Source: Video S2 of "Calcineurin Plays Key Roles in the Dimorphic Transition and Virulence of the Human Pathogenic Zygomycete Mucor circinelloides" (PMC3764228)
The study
Mucor is a human pathogen that can grow either as filaments (hyphae) or as yeast, depending on conditions such as oxygen and carbon dioxide. The authors use inhibitors and gene mutants to test what the phosphatase calcineurin does in its growth form and virulence.

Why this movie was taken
It shows strain R7B (a leucine auxotroph used as wild-type) with the calcineurin inhibitor FK506 at 1 µg/mL. A companion movie shows the same strain without drug. One panel, greyscale transmitted light, with no fluorescent marker; grey levels report only shape and refraction. The time-lapse methods describe spores placed on YPD agar, but the starting cell and medium are not stated for this movie. Playback is stated as 900× real speed; the methods give one image every 30 s, played at 30 frames per second, for related movies. Many frames in this file are repeats, so the real time per frame is uncertain. No clock or scale bar.

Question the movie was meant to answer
How does Mucor grow, and what form does it take, when FK506 is present?

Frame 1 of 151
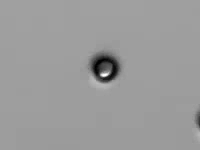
The cell at the centre is a single Mucor cell before any visible outgrowth, probably a sporangiospore, though the starting cell is not stated and a round yeast mother could look similar. It is nearly spherical, with a strongly refracting edge and no germ tube or bud; a second cell is only partly in view, too far away to touch it.

From other work, a resting M. circinelloides spore is ellipsoidal and rounds up as it swells (PMC10849972), so the near-spherical shape hints that swelling may already have begun. With oxygen the swollen spore then polarises: actin and secretory vesicles focus on one or a few sites, and each sends out a germ tube that lengthens from its tip into a hypha with few cross-walls. With little oxygen and high carbon dioxide, it instead buds at several sites and grows as yeast.

Calcineurin, a phosphatase activated by calcium and calmodulin, may help make that choice. FK506 binds the small protein FKBP12, and the complex blocks calcineurin. The test is whether outgrowths from this cell can lengthen and hold a growing tip, or whether the cell swells, buds or arrests instead. One frame cannot tell whether the cell is still resting or already swelling, nor whether the drug has acted.

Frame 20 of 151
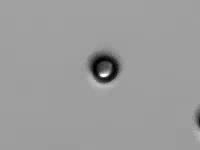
The cell is in its round, unpolarised phase and has begun to swell evenly. It keeps one smooth outline, with no germ tube, bud or flattened side where a growth site might be forming, but it has widened by about 5%. The widening builds up in small steps through the interval and does not depend on the lamp level, so a brief focus change explains it poorly. Water is probably entering while new wall is laid down all round.

The cell stays strongly refractile, so its contents have not visibly thinned, and nothing suggests that it has burst or collapsed. This quiet period does not yet reveal a drug effect. In other work, Mucor spores that are not exposed to the drug also spend a long time round before any outgrowth appears, so this phase fits normal early germination.

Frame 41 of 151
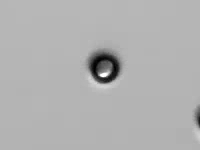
The cell is swelling slowly, enlarging in all directions without choosing a growth site. Its outline is now about a tenth wider than at the start, and the widening has gone on gradually at much the same pace. The clear centre has broadened along with the dark rim, which fits real enlargement better than defocus. If the cell stays spherical, its volume has grown by roughly a third. The visible edge of the neighbouring cell also creeps further into view while the central cell stays in place, so the neighbour is probably swelling too.

Underneath, turgor is probably stretching a wall that is being loosened and rebuilt over the whole surface, with vesicles delivering new membrane and wall-building enzymes all round. The still-strong refraction suggests that the contents are not greatly diluted, so synthesis may be keeping pace with water uptake.

If this reading is right, FK506 has not stopped early growth. Whether it affects polarity is still open, because no germ tube or bud has appeared.

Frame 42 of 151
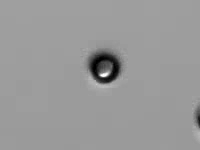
The cell has not visibly changed over this single step: it is still round and unpolarised, with the same outline and no bud or germ tube. The whole field, empty medium included, dims together, so the darker look of the cell comes from the lighting and does not mean that its contents have become denser or its wall thicker.

The lack of visible enlargement does not count against slow swelling. Growth that took some forty frames to widen the cell by about a tenth would add far too little in one frame to detect, and this frame may add little real time. Wall is probably still being added over the whole surface, but this step neither supports nor weakens that reading. It also leaves open whether FK506 affects the cell's choice of a growth site.

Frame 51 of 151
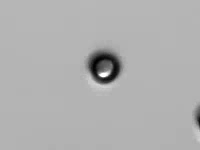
The cell goes on swelling in its round, unpolarised phase, with no germ tube, bud or bulge at any part of its edge. It has widened by about 3% since frame 42, the same slow pace as before, and the gain shows clearly when the two ends of the interval are compared under equal lighting. The enlargement is therefore continuing and not merely holding, as expected if wall is added while turgor stretches it.

A bud or hypha needs secretion concentrated on one patch of wall, so that turgor pushes that patch out faster than the rest. No such patch shows here, so delivery is probably still spread over the whole surface, although a site could already be marked by proteins that transmitted light cannot reveal. The strong refraction also persists, with no sign of bursting or collapse. The drug's effect on growth form therefore remains untested.

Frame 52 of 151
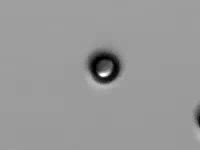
The cell has not visibly changed over this single step: it remains round and unpolarised, with the same outline and clear centre and no bud, germ tube or bulge. The medium dims along with the cell, so its darker look is again a matter of lighting and reports no change in its wall or contents.

One step is too short to show swelling at the slow pace suggested earlier, so this neither supports nor weakens the idea that wall is still being added over the whole surface. It does show that no sudden event, such as bursting or collapse, took place here. Whether the cell under FK506 will go on to form a hypha, bud as yeast or stay round is still undecided.

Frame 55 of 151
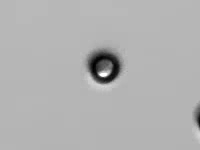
The cell has not visibly changed over these three steps: it is still round and unpolarised, with the same outline and clear centre and no bud, germ tube or bulge. The medium brightens together with the cell, so the paler look reflects the lamp and does not mean that the contents have taken up water or thinned. The visible part of the neighbouring cell also keeps its shape, though too little of it shows to tell whether it has an outgrowth elsewhere.

The interval is too short to reveal swelling at the pace estimated earlier, so wall may still be being added all round, or growth may have paused; these frames cannot separate the two. The unbroken outline and strong refraction only show that the wall is still containing the cell. How the cell will grow under FK506 remains open.

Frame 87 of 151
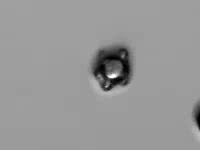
The cell has left its round phase and is growing outward at several sites at once, probably budding as a yeast. It first goes on swelling as a sphere, widening by about 7% more up to frame 72. Then its edge flattens between growing corners: small outgrowths appear on nearly opposite sides from about frame 72, and two more fill the gaps within some seven frames, so four sites are spaced round the mother. All are short and blunt, and none has taken over as a germ tube.

Between frames 80 and 82 the whole cell abruptly shifts by about a tenth of its width and appears to roll, while its neighbour stays put. Buds pressing on the surface may tip it, or the liquid film holding it may give way. A further outgrowth that becomes distinct at that moment could have been turned into view.

FK506 therefore has not blocked this cell from focusing growth. Actin and secretory vesicles are probably delivering membrane and wall enzymes to several separate patches, where turgor pushes softened wall out. Having several sites is not by itself a drug effect: in the undrugged companion movie each spore in view also puts out two or three germ tubes. Low oxygen can cause multipolar budding too. Very young germ tubes remain possible until the outgrowths either round up or elongate.

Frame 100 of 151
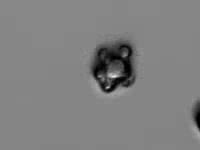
The cell is now budding from several sites as a yeast, because its outgrowths are rounding up instead of lengthening into tubes. The clearest bud has gradually swollen into a small sphere with a narrower base, and the faint bulge at the next corner round the mother has become a distinct round bud. At the corner on the clearest bud's other side, a bulge has also filled out and shows two weak outlines, so it may be two overlapping buds. This makes the young-germ-tube reading I left open much less likely.

A hypha keeps secretion focused at its tip, whereas a round bud probably spreads wall delivery over its surface while its neck widens less. Because several buds enlarge together, no single site appears to be taking all the vesicles. The mother's clear centre changes little, so she is probably supplying material while her own wall stays mostly fixed.

FK506 thus permits polarised emergence here, but no sustained tip growth has appeared. In the undrugged companion, grown with aeration, outgrowths from swollen spores become clearly longer than wide soon after they emerge. The contrast fits a drug effect on what follows emergence, provided oxygen was the same for this cell.

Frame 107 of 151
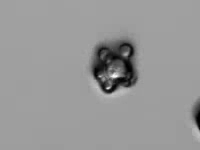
The cell is still growing as a yeast, feeding several buds at once. The clearest bud has widened by roughly a tenth in small steps and stays spherical on a narrower base. The bulge with two weak outlines, at the next corner along from it, reaches outward at least as fast, while the bud on the opposite side changes little. Wall is therefore probably still being added around each bud rather than at one tip, and none has begun to lengthen into a tube.

The new change is inside the mother: her smooth clear centre turns mottled part-way through the interval and stays so as the lighting varies. Vacuoles may be forming or merging as cytoplasm moves into the buds, which would fit a mother supplying her buds. A young bud on her upper or lower face, or a slight focus shift, could look similar. Her outline and strong refraction persist, so the mottling is not a sign of lysis.

This strengthens the yeast reading, but not yet its attribution to calcineurin.

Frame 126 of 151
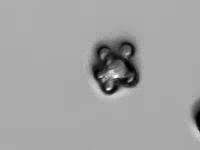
The cell is still budding from several sites, and a bud that had been indistinct now stands out. At the corner next to the clearest bud, the bulge with two weak, overlapping outlines gradually fills out into one broad, rounded lobe with a strongly refracting edge. One bud has probably outgrown or covered its neighbour, although a bud tilting into focus could add to the effect. The clearest bud widens by about another tenth, and the round bud at the next corner also creeps outward; both stay spherical.

A small rounded body with its own dark outline also becomes clearer over the mother's edge, beside that second round bud. It is probably one more bud, growing on her upper or lower face, so the visible rim undercounts her growth sites. The buds thus seem to share the mother's supply, with wall still added around each one. No bud has lengthened into a tube or visibly separated.

The mother's mottling persists and its pattern shifts while her outline holds. That favours moving vacuoles or cytoplasm over a brief focus change. Under FK506, then, yeast-like growth is sustained, not just a passing stage before a germ tube within the time seen so far.

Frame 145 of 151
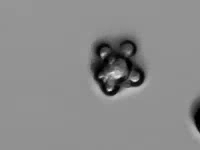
One bud abruptly comes to stand apart from the mother, the first sign that a daughter may be separating, though her neck may simply be uncovered. The broad lobe next to the clearest bud creeps outward at first. Then, in the single step from frame 139 to 140, its edge jumps outward by about a fifth of the bud's own width while the mother and the other buds stay put, and a curved edge of the mother becomes visible between them. It hardly moves further.

Wall growth had been much slower, so this jump looks mechanical. A septum may have closed the neck, letting turgor round up both walls; equally, a crowded bud may have slipped or tilted, or the liquid film around the cells may have drawn back. In the companion movie of the calcineurin mutant, a bud's border with its mother appears almost as suddenly, yet that bud stays beside her, so the change alone does not show separation.

A fainter small lobe remains beside its base, which supports the earlier idea that one bud was covering another. The other buds keep enlarging slowly and stay rounded, and none forms a tube. Under FK506 the cell thus persists in multipolar, yeast-like growth; whether its daughters are independent cells is still unknown.

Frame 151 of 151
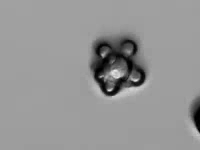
The cell ends the movie as a budding yeast: a mother still carrying several rounded daughters, with no germ tube. Growth has not stopped, because the cluster as a whole covers about 3% more area over these last frames, close to its pace in the interval before, with the gain spread over several buds. The daughter that shifted earlier keeps its new position, which favours a lasting change at its neck over a passing focus change. It hardly moves further away, however, so it may still be joined or simply stuck to the mother.

Inside the mother, an irregular bright patch gradually gathers into a compact, round body. This is probably a vacuole rounding up or merging, though a bud on her upper or lower face could look similar.

Under FK506, this cell selects growth sites and makes wall but sustains no hyphal tip. That fits a need for calcineurin in hyphal growth. The undrugged companion, where spores send out tubes, and the companion movie of a mutant lacking a calcineurin regulatory subunit, which buds in the same multipolar way, both support that reading, although the oxygen supply for this cell is not stated.

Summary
Mucor makes a hypha by keeping secretion and wall building focused at the tip of each outgrowth. It grows as yeast by spreading wall delivery around rounded buds. Here one round cell, probably a spore, swells steadily and evenly: it is about a tenth wider by frame 41 and nearly a quarter wider by frame 72, so its volume has nearly doubled, probably as turgor stretches a wall being rebuilt all round. From about frame 72 it breaks symmetry, first on nearly opposite sides, and by frame 79 four sites are spaced around it. The whole cell shifts abruptly between frames 80 and 82. By frame 100 the outgrowths are rounding up, so it is budding, and by frame 107 the mother's interior is mottled. A lobe fills out by frame 126, then abruptly stands apart between frames 139 and 140. At frame 151 the mother still carries several rounded daughters, still slowly enlarging, and no hypha. Under FK506 the cell can still swell, choose growth sites and build wall, but no site becomes a lasting tip. Real times are uncertain.

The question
With FK506 present, this cell grows as a multipolar budding yeast. The movie answers the question of form clearly for this one cell: frame 55 shows it round, frame 87 shows several outgrowths, and frames 100 to 151 show them round and never tubular. It answers only partly for Mucor in general, because the neighbouring cell is mostly out of view; its visible edge reaches steadily further in, so it probably enlarges too, but shows no clear bud. The movie alone cannot show that calcineurin inhibition is the cause. The companions help: undrugged R7B spores, with aeration, each put out two or three germ tubes, and a mutant lacking the calcineurin regulatory subunit CnbR buds like this cell without the drug. Other work reports that FK506 or loss of CnbR gives yeast growth even with oxygen, with protein kinase A activity staying high (PMC6989107). Oxygen is not stated for this movie, and a later switch to hyphae is not excluded.

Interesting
1. The drug seems to change what follows emergence, not the use of several sites. Undrugged spores in the companion also start two or three outgrowths, but these lengthen into tubes, whereas here at least four round up and persist together (frames 87 to 151). I am fairly sure of the contrast, unsure of the mechanism. Imaging tagged exocyst or actin with and without FK506, at controlled oxygen, would show whether secretion leaves the tip.

2. One daughter shifts outward in a single step, frame 139 to 140, and then holds its place. A septum may have closed, letting turgor push the walls apart, but slipping, tilting or a retreating liquid film could do the same. I am sure of the shift, much less of separation: in the mutant movie a similar border appears suddenly and the bud stays beside its mother. Chitin staining, z-stacks and photobleaching of cytoplasmic GFP would show whether the neck is closed.

3. The mother's interior turns mottled by frame 107 and holds a compact bright body by frame 151. Vacuoles may be merging as cytoplasm enters the buds. My confidence is low, because a bud above or below her could look similar, and a separate small outlined body over her edge is probably such a bud. A vacuole dye with z-stacks would decide.

